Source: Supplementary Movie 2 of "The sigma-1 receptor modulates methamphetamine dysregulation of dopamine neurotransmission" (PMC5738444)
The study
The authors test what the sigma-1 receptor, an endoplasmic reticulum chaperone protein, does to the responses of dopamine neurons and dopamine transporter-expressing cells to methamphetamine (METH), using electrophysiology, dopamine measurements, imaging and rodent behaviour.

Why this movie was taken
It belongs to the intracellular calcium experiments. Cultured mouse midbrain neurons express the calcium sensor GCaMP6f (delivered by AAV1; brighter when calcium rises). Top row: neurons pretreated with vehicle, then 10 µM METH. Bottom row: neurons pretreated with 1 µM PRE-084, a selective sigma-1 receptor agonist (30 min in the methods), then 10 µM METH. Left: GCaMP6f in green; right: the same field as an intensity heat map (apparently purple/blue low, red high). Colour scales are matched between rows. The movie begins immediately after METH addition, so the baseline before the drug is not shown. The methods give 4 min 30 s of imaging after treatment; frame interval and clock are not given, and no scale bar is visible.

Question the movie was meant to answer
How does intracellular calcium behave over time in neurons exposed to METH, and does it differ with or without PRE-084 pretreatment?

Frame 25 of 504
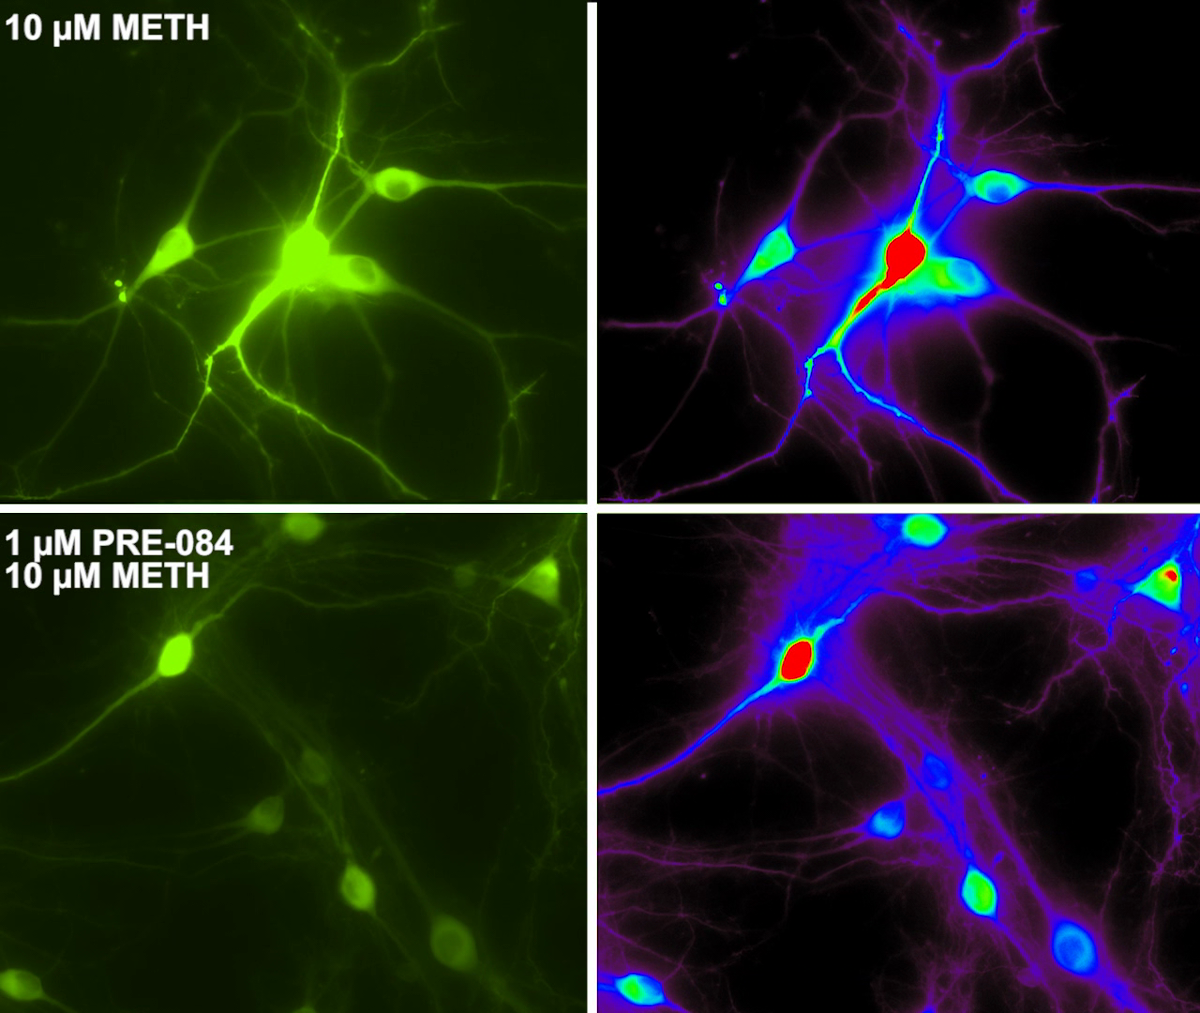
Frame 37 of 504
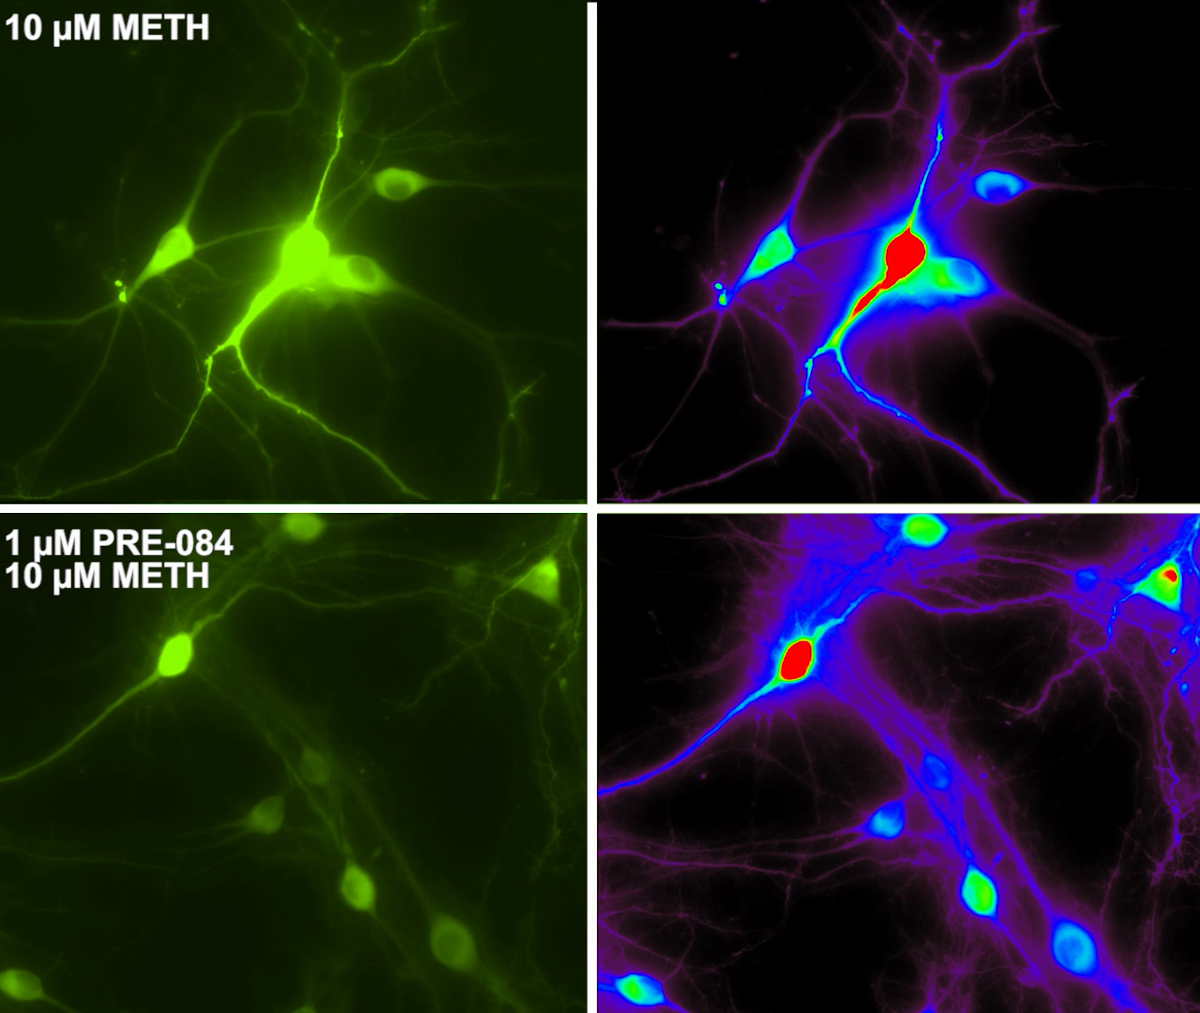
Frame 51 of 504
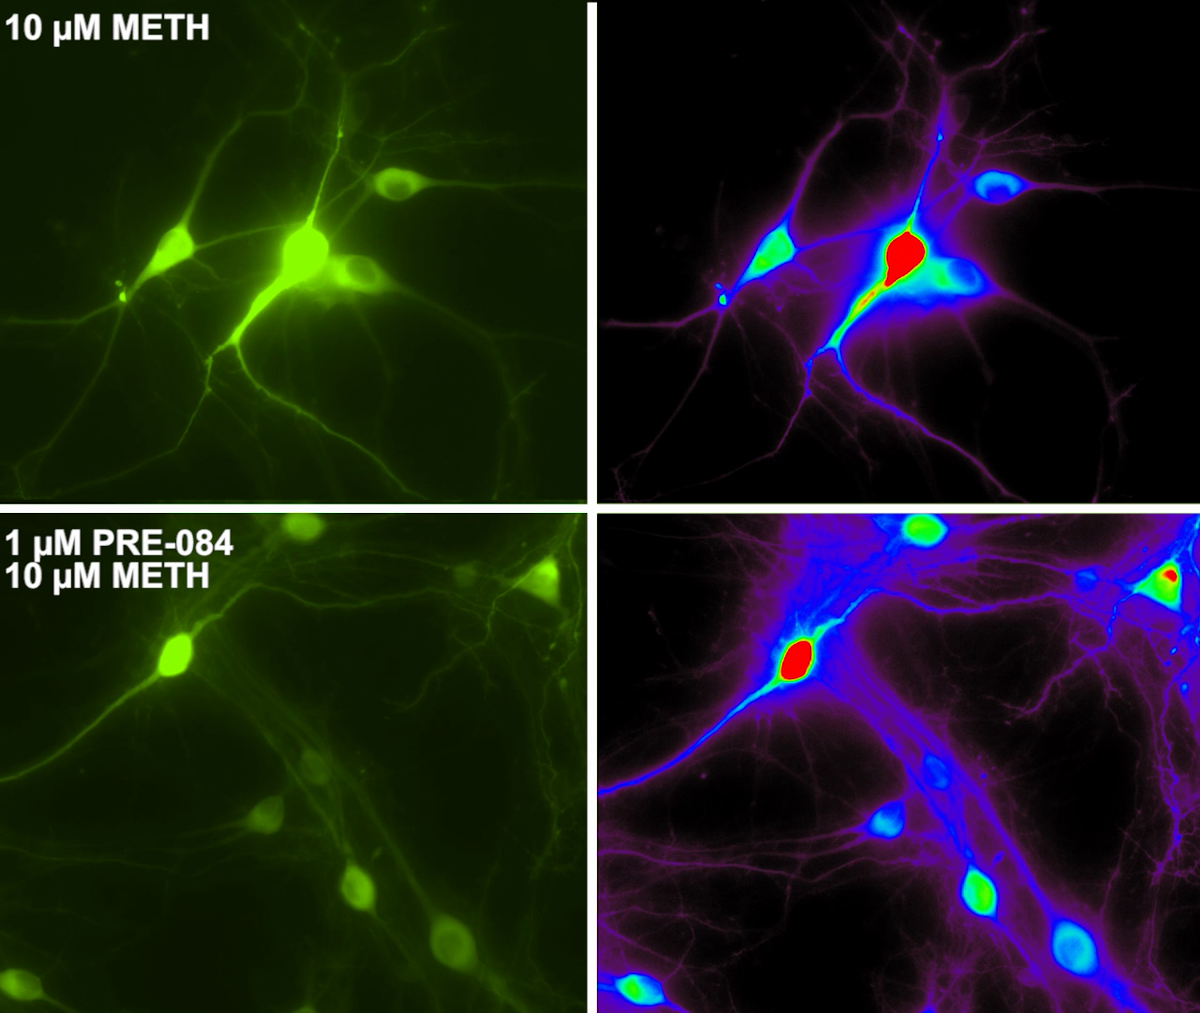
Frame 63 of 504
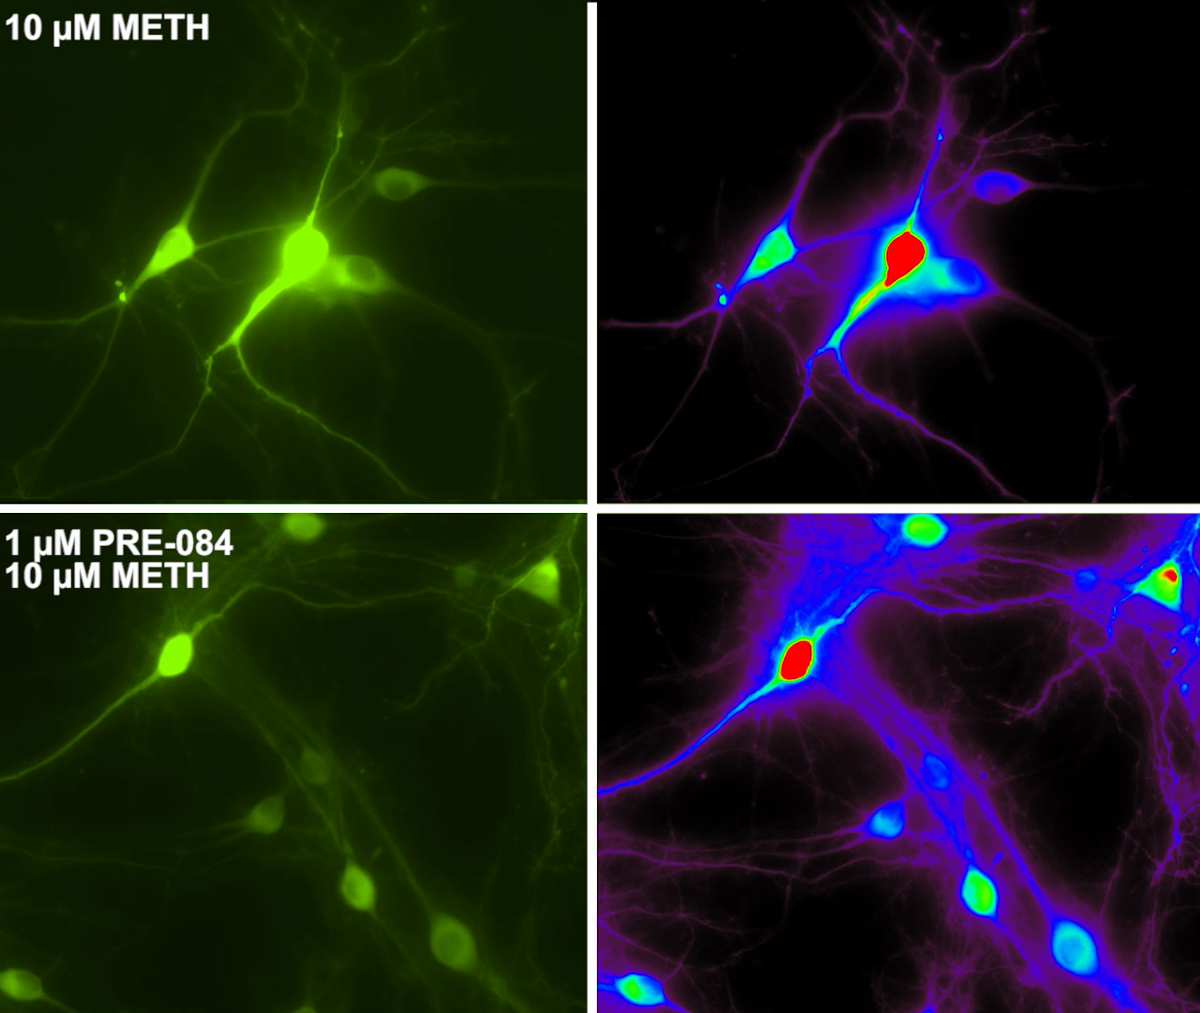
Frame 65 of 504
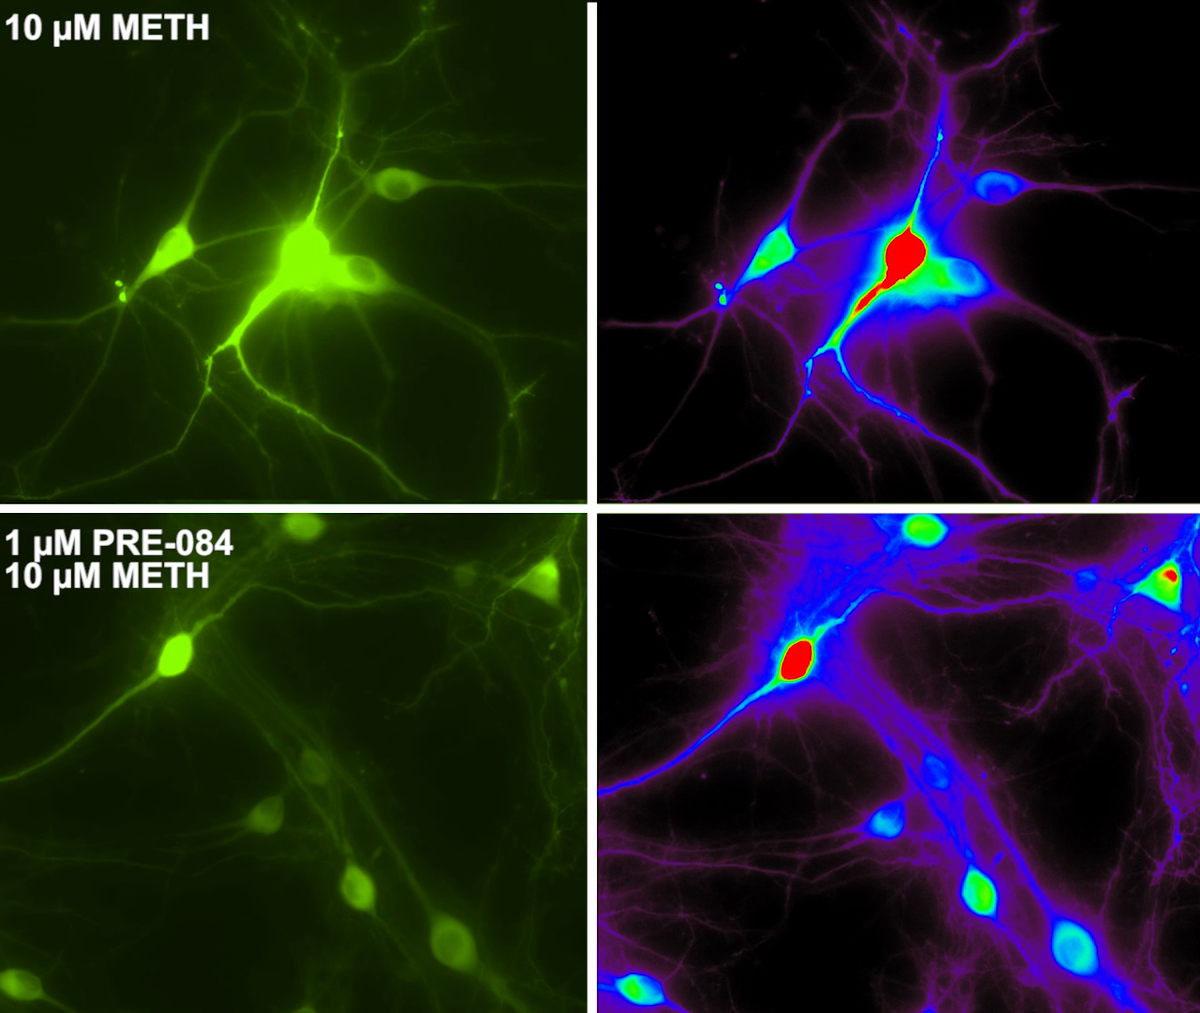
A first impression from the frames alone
One PRE-084 neuron brightens slowly to about twice its early minimum without recovery. Seen: the soma climbs from dim at 25, through intermediate at 87, to bright at 237 to 503, and the process beyond it also strengthens late. No sharp event is evident. Most other somata here change far less, so global light change is unlikely, although late sharpening of the mesh allows some focus drift. Inference: tonic entry, ER leak, store-operated entry, slower extrusion or early injury. This does not fit a simple idea that sigma-1 activation flattens calcium in every cell.

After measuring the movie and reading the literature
One sigma-1-agonist-treated neuron brightens through the movie
In the one dish shown with a sigma-1 receptor agonist, 1 of 8 measurable neurons dips and then roughly doubles its calcium-sensor signal after methamphetamine without recovering; the brightening is real, but part of its slow shape is shared with nearby structures, its cause is untested, and it fits the cell-to-cell variation that the paper's averages hide.

What cannot be tested comes first. The movie begins after METH, and offers no mock addition, METH-free agonist field, reference dye or channel block. Neither METH as cause nor any calcium source can be established, and the companion movie carries no calcium sensor.

The brightening itself is there. In the PRE-084 field, 1 of 8 measurable somata ends at 1.99 times its early minimum; the other seven end at 1.08 to 1.24 times theirs. Against the first two frames the gain is 1.65-fold, because the cell first dips. It climbs fast to frame 90, nearly levels, then climbs again. Its near process doubles, while far along the bundle no clear rise is measurable.

Blur does not explain the size. Soma width stays at 39-40 pixels. Width is insensitive to mild blur, but mild blur costs little light: sigma 10 removes 11%, and even sigma 18, which widens the soma to 50 pixels, removes 35%. Background is flat and lateral drift negligible. Rapid fluctuations are shared with the cell's own processes (r about 0.75) and hardly with seven other somata, and their map follows its process. The same test finds sharing between other pairs, so it can detect it.

Several measurements narrow this. The right-hand mesh rises even more, 2.18-fold, with the same early dip, and tracks 93% of the neuron's slow variance; slow increments also correlate with somata H and G, which step slightly at its steps. One soma edge sharpens and the process narrows. A shared influence, such as fluid addition, slight refocusing or network drive, therefore probably contributes. The fast signal is the cell's own; the slow rise is only partly shown to be.

Tonic activity with voltage-gated entry is the simplest calcium source, but spike-like transients are not resolved. Store leak and slower extrusion remain open. No swelling or blebbing was seen.

The point that the agonist does not flatten every cell is right for this field, where soma B also gives a large transient. It hardly contradicts the paper: the text says "prevented", yet Fig. 10f plots a residual mean near 20% over 42 neurons. This field's median peak rise is 19% over its first frames, a post-drug reference and so a loose comparison. Figure 10 and the supplements show no single-cell traces.

The nearest opened paper is the source itself. What remains new is one neuron's time course, with half the vehicle somata clipped and no baseline: ordinary heterogeneity until shown otherwise.

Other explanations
What the signal is (with calcium 0.82): focus drift as main cause 0.08. For: shared early dip, mesh and one soma edge sharpen, process narrows. Against: blur able to halve E would widen it to 50 px or more, and measured width is constant. A minor focus contribution is likely. pH or other sensor change 0.07; not excluded without a reference dye. Lamp, gain or display change 0.03; flat background and C, D nearly flat over the first 200 frames argue against it.
Source if calcium (activity or voltage-gated entry 0.6): ER leak, store-operated entry or slower extrusion 0.2, not addressed by any measurement; early injury 0.05, no swelling or blebbing seen but viability untested; undetermined 0.15.
Trigger: METH 0.4; spontaneous change or a field-wide response to fluid addition 0.6. For the latter: early dip in E, H, I and mesh (0.83-0.96 of frames 1-2) and shared slow increments.

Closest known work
Nearest, opened: PMC5738444 (source): same assay, drug and agonist; reports a reduced but non-zero mean peak. Left as new: only the time course of one neuron. PMC6752877 (opened, selected passages): 10 uM METH on GCaMP6f midbrain cultures; reports activity of neurons skewing downward, D2-dependent; no PRE-084 and no slow riser in the passages read. PMC10448275 (opened, selected passages): cultured dopamine neurons with jRGECO1a; spontaneous calcium fluctuations flattened by TTX, amphetamine raises calcium under D2 block; other drug, sensor, no sigma-1 ligand. Not opened, abstract only: PMC8177503 (spikes inferred from GCaMP in dopamine neurons), PMC5445107 (sigma-1 and N-type channels).

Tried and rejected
Rejected: focus as main cause (simulated blur); global light change and lateral drift; the mesh being E's own arbor (its fast correlation with E is -0.06, a check, and the map does not cover it). Tried and not conclusive: nucleus/cytosol ratio; width alone; spike-shape skewness; step alignment, whose 9 events were chosen from E itself, so its own p values are circular and only other structures' are informative. Withdrawn from the first version: that the rise belongs wholly to this cell, and that published cultures show mixed responses to amphetamines.

